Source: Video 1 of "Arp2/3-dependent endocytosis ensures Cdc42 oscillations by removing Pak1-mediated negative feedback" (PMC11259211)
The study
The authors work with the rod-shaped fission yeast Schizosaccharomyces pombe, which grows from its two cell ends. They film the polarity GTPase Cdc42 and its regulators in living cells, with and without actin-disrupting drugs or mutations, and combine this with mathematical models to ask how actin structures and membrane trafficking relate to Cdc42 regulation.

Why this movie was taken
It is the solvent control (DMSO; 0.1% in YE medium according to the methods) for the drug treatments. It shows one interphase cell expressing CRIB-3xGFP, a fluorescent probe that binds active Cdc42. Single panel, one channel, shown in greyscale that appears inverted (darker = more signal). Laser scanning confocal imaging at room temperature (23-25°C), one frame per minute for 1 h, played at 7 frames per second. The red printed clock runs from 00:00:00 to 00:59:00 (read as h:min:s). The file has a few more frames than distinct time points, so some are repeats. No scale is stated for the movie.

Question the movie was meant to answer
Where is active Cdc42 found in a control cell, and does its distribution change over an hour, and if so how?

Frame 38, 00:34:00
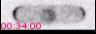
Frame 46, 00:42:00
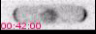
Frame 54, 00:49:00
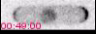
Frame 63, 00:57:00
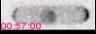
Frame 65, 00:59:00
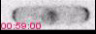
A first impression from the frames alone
The first end seems to advance more slowly just when its active-Cdc42 cap is largest and steadiest. Seen: from 49 to 57 min the first end carries some of its thickest caps and does not collapse. Yet its outer edge in the fixed close-ups moves much less per minute than its average from 0 to 49 min, roughly a third by eye. The whole cell also lengthens somewhat more slowly. A shift of the cell toward the opposite end could hide some advance, but the nucleus moves toward the first end in this period, which argues against a simple shift. Known: active Cdc42 promotes actin cables and exocytosis at tips. Inference: the amount of Cdc42-GTP may not limit extension here. Wall synthesis, turgor or vesicle supply could limit it, or a wide or persistent cap could be a sign of slowed growth or weaker removal by membrane delivery. A cell-cycle slowdown before mitosis is another explanation. The notes stress growth continuing through Cdc42 dips; this is the converse case.

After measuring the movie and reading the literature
Tip slowdown may be the cell sliding
In the one control yeast cell filmed, the end with the largest active-Cdc42 cap seems to slow late in the hour, but the cell's overall lengthening does not detectably slow, so a link between cap size and tip growth is not established; a small shift of the whole cell is the likeliest, though unproven, reason.

Two limits come first. This is one slow spell in one control cell, and the decisive test, tracking both ends against a mark on the wall, cannot be run on this movie. A substitute using cytoplasm texture was inconclusive: the left body appeared to move 0.7 px left and the right body 0.2 px right.

The question is whether the dominant end of a fission yeast cell slows its growth when its cap of active Cdc42 is largest and steadiest. The visible part is real. After removing five repeated frames, the first-end cap is about 1.5 times larger over 49-57 min than before and fluctuates less. The outer edge of that end moves 0.171 px/min before 49 min and 0.082-0.098 afterwards, by several edge definitions, and cap brightness hardly biases the fitted edge.

Slower growth does not follow. Whole-cell elongation, which sliding cannot change, is 0.196 px/min up to 49 min, 0.181 over 49-57 and 0.164 over 49-59 (p = 0.24). The answer depends on the window: 0.195-0.206 from 46-48 to 57 min, but 0.12 from 51 min. A drop smaller than about 36-43% would be missed, so no slowing is detected rather than excluded.

The far edge makes up the difference. It moved inward by 0.32 px, which a walled tip should not do, then outward by 0.80 px though its cap was weak. Displacements of the two ends are anticorrelated even from minute to minute. Both fit a small slide, first toward the first end and then back. A true handover of growth would also give the later part. The nucleus moves toward the first end as first reported, but wanders both ways and is no fixed mark.

The link to cap size is also weak. An equally slow spell of this tip occurs at 8-19 min, while the other large-cap spell, starting at 20-22 min, is fast. Over the hour, cap and tip speed are uncorrelated (r = -0.09). Against this, 6-min blocks and lagged correlations lean negative. In the one CK-666 cell the largest cap goes with mid-range speed.

The cell is long for its width, so a slowdown before mitosis could contribute; growth is known to slow at mitosis.

The figures opened show no extension rates. The nearest paper opened, PMC4618311, already separates Cdc42-GTP pattern from growth geometry.

Seen: a large steady cap, a slower edge in the picture, no detectable slowing of elongation. Inferred: sliding. Untested: any mechanism.

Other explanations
(a) Growth really moves to the opposite end while the first end slows (about 20%). For: left edge 0.07-0.10 px/min over 49-59; outward jump of 0.80 px, 0.5 px beyond its 30-34 min position; right-body texture shows no leftward slide. Against: the left cap is then at its lowest, and its edge moved inward beforehand. 
(b) Pre-mitotic slowdown (about 10%). For: length/width about 3.7, near division size by inference; elongation 0.12 px/min over 51-59. Against: CRIB stays at tips, no mitosis, and elongation was slower earlier (0.07-0.09 px/min in 10-min windows around 9-22 min). 
(c) Cap size uncoupled from, or a large cap marking, slower extension (about 10%). For: windows starting 46-50 min combine the largest caps with slow right edges (0.08-0.10 px/min); 6-min blocks give r = -0.37 to -0.40; lagged, smoothed correlations of tip speed with cap are mostly negative (to -0.43), and elongation reaches -0.60 at a lag of 9 min. Against: tip speed with cap r = -0.09 over the hour (p = 0.82), +0.41 up to 48 min (p = 0.18); the other large-cap spell, starting at 20-22 min, has fast extension (0.205-0.216). 
(d) Edge shift from cap brightness: 0.04 px or less in the fitted edge, too small.

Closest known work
PMC4618311 (opened), the nearest: wall-bound quantum dots and CRIB-3GFP in fission yeast. Same: Cdc42-GTP pattern does not define growth-domain geometry; raw growth velocities fluctuate; growth fluctuations have been imputed to Cdc42 cycling. Differs: growth-domain shape and width, not extension rate against cap amount over time. Left as new: only the untested idea that one end slows during a large, steady cap; no new result is established. 
PMC8221806 (opened): steady interphase tip growth, slowing in mitosis and cytokinesis; no cap-against-rate comparison in the passages read. 
PMC1444923 (opened): length growth with rate change points, ceasing from mitosis to cytokinesis. 
PMC7464287 (opened): Cdc42 oscillation model; no tip speed comparison in the passages read. 
PMC11437197 (opened): Cdc42 and membrane flow; nothing matching. 
Das 2012, cited by the source, did not come up in my searches and was not opened.

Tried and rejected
Threshold edges (biased by cap brightness). Fixed rows (vertical drift; redone along the axis). Nucleus as reference (wanders). Cytoplasm texture as reference (inconclusive, did not confirm the slide). Lagged cap-rate correlations, -12 to +12 min: right tip within about 1.5 s.d. of circular shifts, elongation to -0.60 (circular-shift s.d. 0.21) at 9 min, one of many, not pursued. Total cap against elongation up to 48 min: r = 0.65 with no circular shift as large, one of several pairings, falling to 0.42 (p = 0.12) over the hour.

